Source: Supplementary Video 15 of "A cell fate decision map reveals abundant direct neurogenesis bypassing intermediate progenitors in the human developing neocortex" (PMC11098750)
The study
The authors film dividing basal radial glial (bRG) cells, progenitors that often carry a long basal process, in slices of human fetal frontal cortex and cerebral organoids. They then fix and stain the slices to identify the fate of the daughter cells, and ask whether inheriting the process is linked to fate.

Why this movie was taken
It follows one bRG cell and its daughters, with attention to their processes. The video caption says fetal tissue; the legend of the apparently matching figure mentions organoid batches, so the tissue is not fully certain. No drug treatment is mentioned. Scattered cells express GFP from a retrovirus, shown in white; GFP fills the cell and does not report fate. Single panel, spinning-disk microscope, 20x objective; frames are maximum projections of stacks 80-100 µm deep. The printed clock, apparently hours:minutes, runs from 00:00 to 38:00, about 15 min per distinct frame (estimated). Scale bar 50 µm. The direction of the basal side is not labelled.

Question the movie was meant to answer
What happens to the cell body and processes of a bRG cell and its daughters over the recording?

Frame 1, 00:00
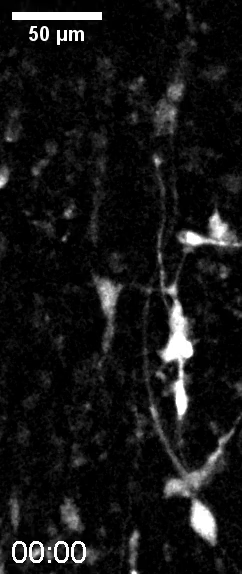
Basal radial glia are neural progenitors that have lost their attachment to the ventricular surface and divide deeper in the developing cortex. Many keep a long basal process, which in other work anchors the cell, carries signals and guides migrating neurons. Before dividing, the soma often jumps along this process (mitotic somal translocation), then rounds up and splits. One daughter may inherit the fibre while the other has to grow its own or do without. Following the processes through division, then staining the daughters, tests whether inheritance goes with fate; GFP alone shows only shape and lineage.

The retrovirus integrates in cycling cells, so the labelled cells are progenitors or their recent progeny. At the start they look to be in interphase: their somata are elongated or tapered, and none is clearly rounded for mitosis. Several thin processes run roughly parallel, probably along the radial axis. An oval soma beneath a tight group of bright somata has the longest, a curved fibre traceable for over 120 µm alongside the group, the typical bRG shape. The group itself sends out one more than 70 µm long to a small swollen tip, possibly a growing end. Beside it, a dimmer cell has a broad, forked end and a single tapering process opposite. Which cell will divide is not yet evident, and because depth is projected, crossing fibres need not touch or belong to the nearest soma.

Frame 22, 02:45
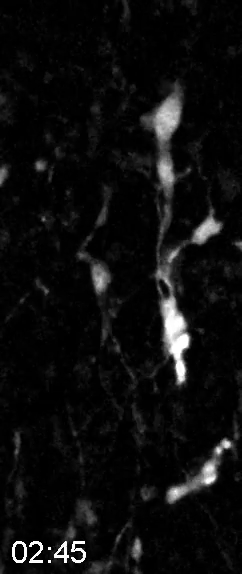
A bRG cell performs mitotic somal translocation and then divides, the first division of the movie. Until 01:00 its oval soma sits at the foot of the long curved fibre. Successive frames then catch it partway along that fibre at 01:30, beside the bright group at 01:45 and well beyond the group at 02:00: about 200 µm in 45 min. In other work this jump depends on myosin II and its regulator ROCK and runs along the basal fibre toward the pia (PMC6710321), so this direction is probably basal.

By 02:15 two bodies replace the one, holding together about as much GFP as it did: a smooth sphere about 13 µm across, and beyond it a larger body tapering into the ascending process. Full rounding of the mother falls between frames. The upper daughter therefore probably inherits the process, while the lower starts without one. By 02:45 the lower daughter has lengthened, still linked to its sister, and grows a fine side process.

The bright group keeps its own thin fibre beside this path and compacts as its lowest body draws closer. The dim neighbour has changed from fork-ended to bipolar, with a kinked process.

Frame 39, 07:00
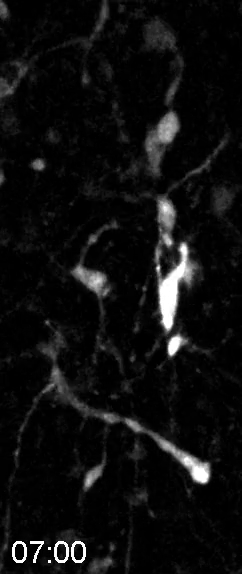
The two daughters of the translocated cell part and take up different shapes; no cell divides clearly in this interval. The upper daughter stays nearly in place and keeps the thick ascending process, which lengthens and curls to a broad tip. The lower daughter separates by about 04:15, puts out thin side processes and drifts about 20 µm back toward the bright group, with no comparable ascending process. The lobe beside the upper daughter was already faintly there before the translocation, so it is a separate, overlapping cell.

The bright group condenses into a spindle. Its side branch extends a long thin tip until about 04:15, then retracts to a short stub, probably as failed adhesions let actomyosin pull it in. A small bright body separates at the spindle's foot, either a neighbouring cell or a shed fragment.

The cell below shows the clearest re-polarisation: it loses its short ends, its soma rounds briefly without splitting, and one long process grows across the tissue, thickening and branching at its tip.

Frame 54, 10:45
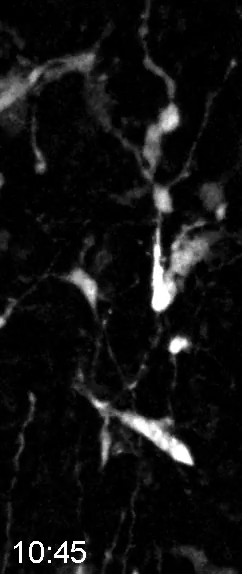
No cell clearly rounds or divides; instead the bright group loosens, and a cell appears to leave along a newly built process. From about 07:30 a dimmer branched arm grows out of the spindle's side, reaching well outward by 09:30. A bulge sits on it at 10:00, and by 10:45 a soma-sized body lies beside the group. This looks like nucleokinesis, a nucleus moving into an established leading process, though a dim cell rising from another depth could look similar. The brightest soma keeps its straight process.

The cell below probably begins the same move: its far branches retract while its soma stretches forward into the thickened process. The bipolar neighbour swaps polarity, losing its curved process as a new one grows sideways with a swollen tip.

The upper daughter of the translocated cell stays put, its broad leading tip replaced by a thin fibre leaving the field. Its sister apparently extends an oblique side process, more than 80 µm long by 10:45, so it is building its own process rather than using an inherited one. The small bright body carries fine processes, so it is probably a cell rather than a shed fragment.

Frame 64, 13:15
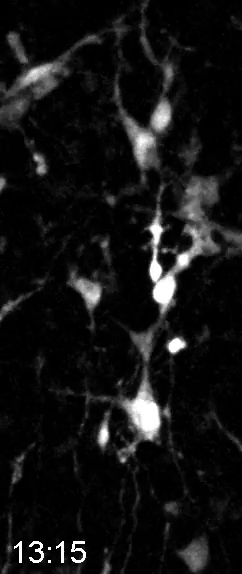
The cell below the bright group re-polarises again without dividing. By 11:15 it buds a new process from its flank, and by 12:00 its pointed rear has pulled in. The new process thickens toward the group and by 12:45 ends in a flared, growth-cone-like tip, while the older side process thins. Probably the cytoskeleton and membrane supply shift to one winning process, perhaps growing along the group's thin lower fibre. This corrects my expectation that the soma would enter the older process.

The lower daughter of the translocated cell reverses its drift. Between 11:30 and 12:45 its soma streams about 25 µm upward along the flank of the dim cell beside its sister, and its long oblique process fades. The two then overlap so closely that they read as one larger body with an ascending process; which of them owns that process is unclear, but overlap is likelier than fusion.

The bright spindle resolves into a compact soma and a beaded, spiky upper strand. No mitotic rounding precedes this, so it is probably a varicose process or overlapping slender cell rather than a division.

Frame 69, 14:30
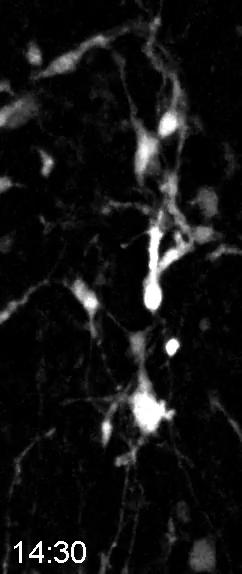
No cell divides here; the bright group shifts material along its processes, and a new ascending branch forms. Until 14:00 the lower swelling on the spiky strand sits against the compact soma, briefly with a gap between them. It then lengthens upward, and by 14:30 the strand is thick and almost smooth. Cytoplasm, or a slender cell's nucleus, may be moving along it; the rapid smoothing argues against a fixed varicosity. The soma meanwhile loses its tapered lower end, with no split.

The side arm also thickens near the soma, while the dim, sheet-like material at its far end narrows into branches. One grows up past the paired cells' somata by 14:30, perhaps using their fibres as a guide, though it may belong to another cell.

Below, the flared tip shrinks to a blunt lobe as its soma sends out a stub on the flank, so that process has not clearly won. Near the upper edge, two overlapping cells separate as the brighter one advances along its process.

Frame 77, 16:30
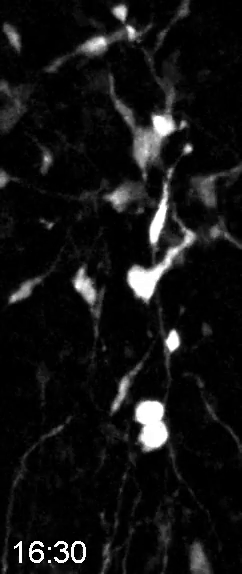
The cell below the bright group divides, the second clear division of the movie. At 15:45 it still carries a tapered ascending process and several branches. By 16:15 it is a smooth sphere about 19 µm across, and by 16:30 two touching round daughters are stacked roughly along the fibre axis. Rounding probably combines loss of adhesion, cortical actomyosin tension and osmotic swelling, before a contractile ring cleaves the cell. Its repeated re-polarisation was therefore interphase exploration, and the soma divides almost in place, unlike the earlier cell that translocated about 200 µm first. Neither daughter shows a thick inherited process. The thin fibre beside them may belong to the group, and a very fine remnant could be missed. The slender body beside the mother persists unattached, so it was probably a separate cell.

In the group, the smooth strand becomes a spindle-shaped body separated from the soma by 14:45, trailing a thread and later extending a thin leading process. This favours a slender cell over moving cytoplasm. The soma left behind swells after 15:45 as the outer part of its kinked arm thins, but it has not divided.

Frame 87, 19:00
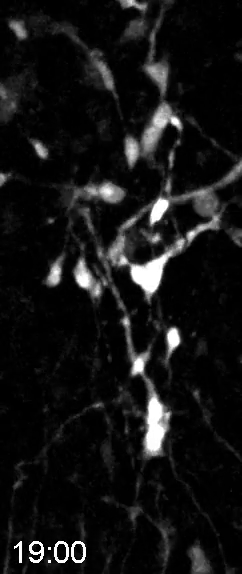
The upper daughter of the new pair re-establishes a long ascending process soon after mitosis, while the lower daughter shows no comparable one. Nothing is visible along the mother's old course at 16:30; a short process appears there at 16:45, and by 17:00 it is several cell lengths long, its tip advancing until 17:45. Retracing the old course that fast favours cytoplasm refilling a thinned remnant, and radial glial fibres can become nearly undetectable in mitosis. New outgrowth is still possible, since human neuroepithelial daughters regrow a retracted process within about half an hour (both PMC5290330). The daughters lose their round shape and press into a column, probably as cortical tension relaxes and adhesions re-form. The slender neighbour crosses the new process and its soma draws up to the crossing, so contact is uncertain.

In the group, the swollen soma becomes triangular without rounding, so it is not dividing. A process from beside the group advances past the compacting slender cell and curves down, its broad growth-cone-like tip reaching the soma's flank by 19:00.

Higher up, the larger body beside the first pair's upper daughter comes apart into a tapered and a broader soma by 18:45, so two cells had overlapped. The tapered one is probably the lower daughter.

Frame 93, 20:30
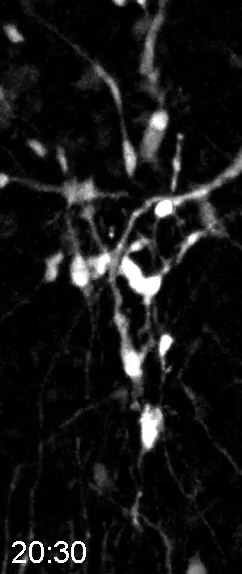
The upper daughter of the 16:30 pair migrates away from its sister, about four hours after division, by moving its soma into its ascending process. The sisters hold together until 19:45. By 20:00 a constriction separates them, by 20:15 the upper soma is stretched along the process, and by 20:30 it is a compact body where the slender neighbour crosses. The bright spot waiting there since 19:00 is probably that neighbour's soma rather than a dilation of the process, although a fainter swelling farther along may be one. A slow preparation followed by a fast jump still resembles saltatory nucleokinesis in other migrating cells, which is powered by microtubule pulling and actomyosin contraction; the mechanism here is a guess, and neighbour and daughter now overlap.

The lower daughter stays put but is not process-free: by 19:30 a descending process thickens beneath it, then thins by 20:30. The sisters now differ in position and direction of process, which alone does not reveal fate.

Higher up, the curved process grows past the group's soma onto the upper daughter's fibre, where overlap hides whether they touch. The triangular soma bulges into a crescent toward that crossing as its opposite arm thins, so it is probably re-polarising. The slender cell becomes rounder, without dividing.

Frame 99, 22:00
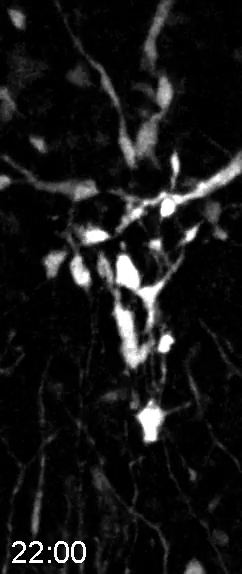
The two sisters keep diverging without dividing again. The upper daughter begins another step of migration: the part of its process ahead of the soma swells by 21:00, and by 22:00 cytoplasm, probably with the nucleus, fills one elongated body there. A thin arm hooks off its rear; it points the way the slender neighbour did at the crossing, so it is probably that cell rather than a trailing process. The lower daughter stays put and re-polarises. Its descending process fades from about 21:30, probably retracting or thinning below detection, while a side process extends from about 21:00 and the soma becomes angular.

The curved process pulls back from the upper daughter's fibre. It thins at 21:30, then by 21:45 ends in a thickened stump, as expected if retraction gathers its cytoplasm. Their apparent continuity was therefore overlap or temporary contact, not one fibre.

The crescent soma supports the re-polarisation reading: its bulk shifts toward the former crossing, leaving a thin three-armed branch point behind, although two overlapping cells could look alike. Near the upper edge, the upper daughter of the 02:15 division leaves the dim cell it had overlapped and moves about 13 µm along the axis between 21:15 and 22:00, its first clear advance since division.

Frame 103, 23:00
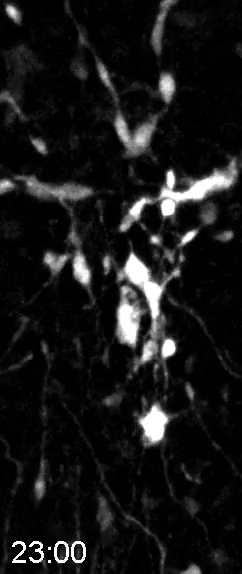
The upper daughter of the 16:30 pair finishes its latest migration step by drawing in its rear rather than advancing its front. At 22:15 the hooked rear is still joined to the soma and at 22:30 it tapers to a point. By 22:45 the soma has shortened into a compact body with its front almost unmoved, consistent with rear release and actomyosin contraction. A small body stays behind where the hook's side arm was, most likely the slender neighbour the daughter had overlapped, though trailing cytoplasm is possible. Ahead, the leading swelling dwindles and thin loops border the soma, perhaps overlapping branches. Its sister stays put and grows short spikes while its side process fades, so it is still changing shape without dividing.

The curved process continues retracting: its stump is visibly connected at 22:15, then shortens into a club by 22:45, supporting the earlier reading that it gathers its own cytoplasm.

The crescent soma becomes pointed with a short ascending tip and broadens its junction with the branch point, whose outer arm turns beaded and shortens. A single re-polarising cell is therefore more likely, though overlap remains possible.

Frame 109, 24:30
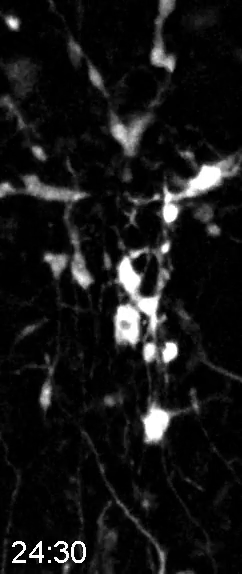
The curved process finishes withdrawing, and its cell shifts its bulk the opposite way. The club thins from 23:30 into a fine, branched remnant by 24:00, while the soma across the bright junction shortens into a teardrop by 24:15. This looks like re-polarisation, with cytoplasm and probably the nucleus drawn into the opposite process.

Near the upper edge, the upper daughter of the 02:15 division climbs about 15 µm farther. By 24:30 it meets the foot of the process above it, probably its own leading process, so the process-bearing daughter is still moving along the axis 22 h after division.

Below and to the side, a dim, slender cell climbs its own thin fibre by several soma lengths in uneven steps from about 23:15, with a forked front by 24:30. This resembles saltatory nucleokinesis.

The crescent soma gains a dim arch from its upper tip to the beaded strand by 24:15. The arch and branch point now outline a ring, although projection may only make them seem joined.

The lower daughter of the later pair stays put and regrows its side process from about 24:00, so the earlier fading was temporary. Its probable sister draws in its trailing spikes and becomes blocky. A dark centre at 24:30 could be a vacuole or a dim nucleus, and is not evidence of division.

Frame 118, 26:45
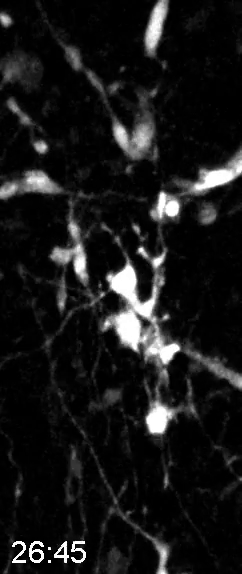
The crescent soma keeps re-polarising, now by building processes on its free flank. Its arch to the branched strand is broken by 25:00, leaving a thin ascending process on the soma and a Y-shaped end on the strand, so the ring was overlap or brief contact. From 26:00 a fine process appears at its flank, and by 26:45 it seems to run far out and join a long fibre from below. Probably new outgrowth is meeting or crossing that fibre; projection cannot show whose it is.

The slender cell slows, then climbs about 30 µm between 25:30 and 26:30, supporting saltatory nucleokinesis.

The probable upper daughter loses its dark centre by 25:00, so that was transient, and grows angular with a side lobe by 26:45. The lower daughter's side process lengthens until about 26:00, then thins as its soma compacts, without dividing.

Beside the small bright bodies, a process from outside the field thickens from about 25:00 and nears the outer body, which stretches toward it; whether they join is unclear.

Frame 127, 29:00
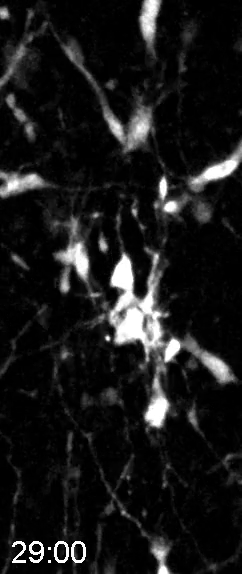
The crescent soma drops its flank process and commits more to its ascending one. By 27:30 the process no longer reaches it, and the soma becomes a teardrop, with its rear drawn into a narrow neck; its apparent join with the long fibre from below was therefore probably crossing or brief contact. A knob on its flank separates and drifts upward, perhaps a shed fragment. Other thin processes now spread from the junction beside the probable upper daughter, which broadens without rounding, but overlap hides their owner.

The lower daughter also swaps direction. Its side process detaches or fades by 28:00, and by 29:00 its soma tapers into a thicker ascending process toward the group, possibly preparing to move, although its sister's region may contribute fibres there.

The process arriving from outside belongs to a migrating cell: its soma and tapered rear are visible by 28:15, following the leading process inward. The outer bright body it approached becomes compact, so stable contact is unproven. None of these cells divides.

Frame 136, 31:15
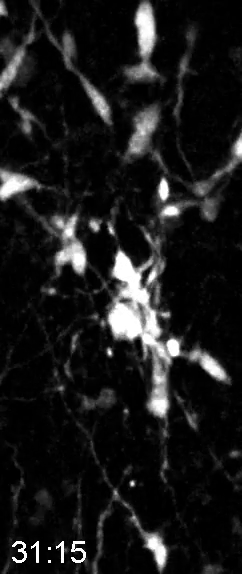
A third clear division occurs, in the dimmer cell beside the tapered soma near the upper edge, probably the dim cell that has overlapped the first pair since the start. At 29:00 it is still wedge-shaped with a process; by 29:30 it is a smooth sphere about 18 µm across, and at 30:00 two touching daughters lie obliquely along the fibre axis. By 30:30 they merge into one elongated column, probably flattening against each other as cortical tension relaxes. The mother divides almost in place. By 31:15 a thin fibre runs from the column's lower end, either a regrown or retained process or one from a neighbour. The cell above, probably the first pair's upper daughter, flares into a growth-cone-like foot facing the new pair.

The lower daughter of the 16:30 pair thickens its ascending process from 30:30 as its soma narrows and shifts slightly upward, supporting preparation for nucleokinesis. A thin descending process persists behind it.

The teardrop soma's neck broadens and it gains a side branch toward the neighbouring strand, while the probable upper daughter stays spiky and undivided. Beside the small bright bodies, a bipolar soma withdraws toward the field edge, leaving a thin, forked process.

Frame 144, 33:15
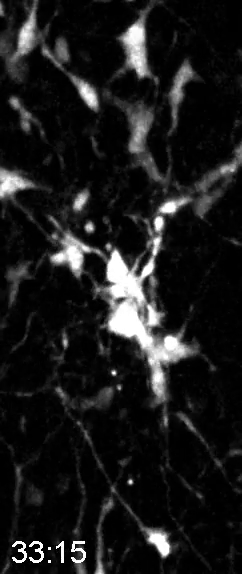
A dim slender cell migrates into the bright group, probably the one that climbed in bursts earlier. Its soma bends toward the small round body from 31:30. Between 32:30 and 33:00 it slides in beneath that body, its outer half narrowing to a thin trailing process. This slow approach and fast final step again fit saltatory nucleokinesis. By 33:15 it overlaps the lower daughter, so contact is possible but unproven. That overlap also complicates reading the daughter itself, whose bright lower end dims as its column shortens from below, weakly supporting upward movement.

The recently divided pair does not visibly separate. Its column develops a waist by 32:30 and, by 33:15, a thick process descends from its lower end, so the pair is probably growing or refilling one; projection hides which daughter owns it. The cell above splits its foot into two prongs around a dark gap, perhaps an unlabelled cell, while its soma moves down toward them.

The probable upper daughter tapers toward the junction without rounding, suggesting renewed polarisation rather than mitosis.

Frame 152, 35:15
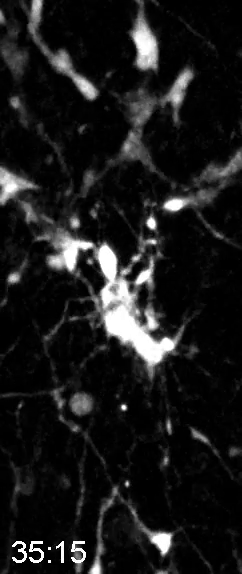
The earlier lower daughter probably moves at last, pulling its rear up into its ascending process. Its descending column shortens from 34:00 and is gone by 35:00, while the limb toward the bright group thickens, leaving only fine threads below. This supports the predicted nucleokinesis, although the slender cell's dim outer half disappears too, so both cells may have contributed.

The recently divided pair begins to separate about five hours after mitosis. Its waist sharpens by 34:30 into two lobes, the lower sending out two spreading processes, so at least that daughter has apparently built new branches rather than keeping a single fibre.

Near the long fibre from below, a dim, elongated cell shortens from 34:00 and becomes a smooth sphere by 35:00, probably entering mitosis; it has not split.

In the group, the teardrop soma becomes a smooth spindle. Fine processes extend from the junction's flank, one led by a swollen tip at 34:30. A dark centre returns there at 35:15, again no evidence of division.

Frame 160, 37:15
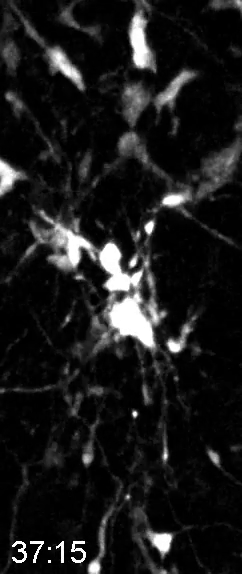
The smooth sphere beside the long fibre was indeed in mitosis: it gives the fourth clear division. By 35:30 it has elongated into two lobes, and at 36:00 two dim bodies lie side by side, roughly across the fibre axis, unlike the stacked daughters at 02:15 and 16:30. They quickly flatten and dim, so respreading or movement out of depth hides which one keeps a process. Just below, a descending fibre draws up, its swollen end rising until 37:00, either a retracting process or a small soma climbing; its owner is unclear.

In the bright group, the junction's dark centre fills by 36:00, leaving a compact soma that contacts its neighbours. The mass below, probably including the earlier lower daughter, shortens into a teardrop, consistent with rear retraction. The small round body parts from it by 37:00, keeping its own branch, so it is probably a separate cell. Dim branched material spreads from the mass's other flank, perhaps a different cell.

In the pair that divided at 30:00, the lower daughter rounds at a sharp constriction but keeps thin processes, so this is probably not mitosis.

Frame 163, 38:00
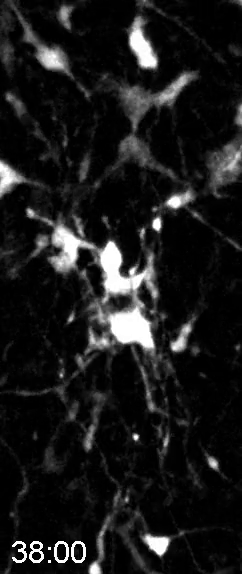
The pair from the third division now clearly spreads rather than divides, as each daughter, about eight hours after mitosis, builds several branches. The lower daughter loses its round outline by 37:30 and becomes tent-shaped, with two descending limbs, confirming that its rounding was transient. The upper daughter flattens and sends a flank limb to the oblique neighbour, apparently meeting it by 37:45, though overlap could mimic contact. A narrow link still joins the sisters, either adhesive contact or an unsevered bridge.

In the bright group, the junction soma and the mass below draw apart, leaving only fine strands across the gap by 38:00. The mass becomes blocky while a descending process lengthens beneath it, so its earlier rear retraction was not a lasting loss of processes on that side, if this one is its own.

Near the upper edge, a spindle-shaped soma, probably the lower daughter of the first division, shifts back and rounds, leaving a thin process; it does not divide before the recording ends. Fate remains for the staining to resolve.

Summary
Basal radial glia are mobile progenitors that extend and withdraw processes, move their somata along them, divide, then respread. Between 01:15 and 02:00 one bRG soma travelled about 200 µm along its own long fibre, a mitotic somal translocation, and by 02:15 it had become two daughters. The upper kept a thick ascending process; the lower was briefly a bare sphere, then grew side processes, drifted back about 20 µm, and moved up again at 11:30–12:45. Three more cells divided almost in place. The cell below the bright group rounded at 16:15 and split by 16:30; its upper daughter regained a long ascending process by 17:00 and moved into it at 20:00–20:30, while its sister exchanged several processes and probably moved only around 34:00–35:00. A dim cell beside the first pair divided at 29:30–30:00; its daughters branched while still linked by a narrow neck. A fourth division followed at 35:30–36:00. GFP shows shape and lineage, not fate.

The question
The movie answers this for shape. It does not mark the cell the authors followed; the best candidate is the one that translocates and divides at 02:15, with the 16:30 division as the alternative. In the first, the soma ran along its fibre and the daughter on the leading side probably inherited that process, as in most described bRG divisions, where the upper cell conserves the basal process (PMC6710321). This daughter stayed near its birthplace, its process thinning to a long fibre, then climbed further from about 21:30. Its sister built its own processes, overlapped a dim neighbour from 12:30 and is probably the tapered soma seen from 18:45. Neither was seen to divide again, although overlap weakens both identities after that. In the second division the ascending process vanished from view at mitosis and reappeared on the upper daughter, so inheritance there is suggested but unproven.

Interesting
First, the 16:30 upper daughter's process was undetectable at division and back along the same course within about 30 minutes. In another fetal recording from this study, an ascending process likewise disappears at cytokinesis and returns by the next frame. Radial glial fibres can thin almost below detection in mitosis, yet neuroepithelial daughters can also regrow one this fast (PMC5290330). Apparent loss would then not mean lost inheritance; I am moderately confident. A brighter membrane reporter, with the process photo-labelled before mitosis, would separate refilling from regrowth.

Second, the first soma covered roughly 55–85 µm in each 15-minute interval and divided within 15 minutes of its last step. A jump that long would move the new daughters far from the mother's starting place. The movement is clear; its drive is not reported here. In other work translocation needs myosin II and ROCK and is independent of centrosome movement (PMC6710321); inhibiting myosin II and labelling the centrosome would test whether such a long jump uses the same motor.

Third, the third pair kept a narrow link about eight hours after mitosis, at 38:00, while both daughters branched. It could be a persistent intercellular bridge or simple adhesion; I have low confidence in either. Midbody staining and photobleaching one sister, to see whether GFP exchanges, would distinguish them.

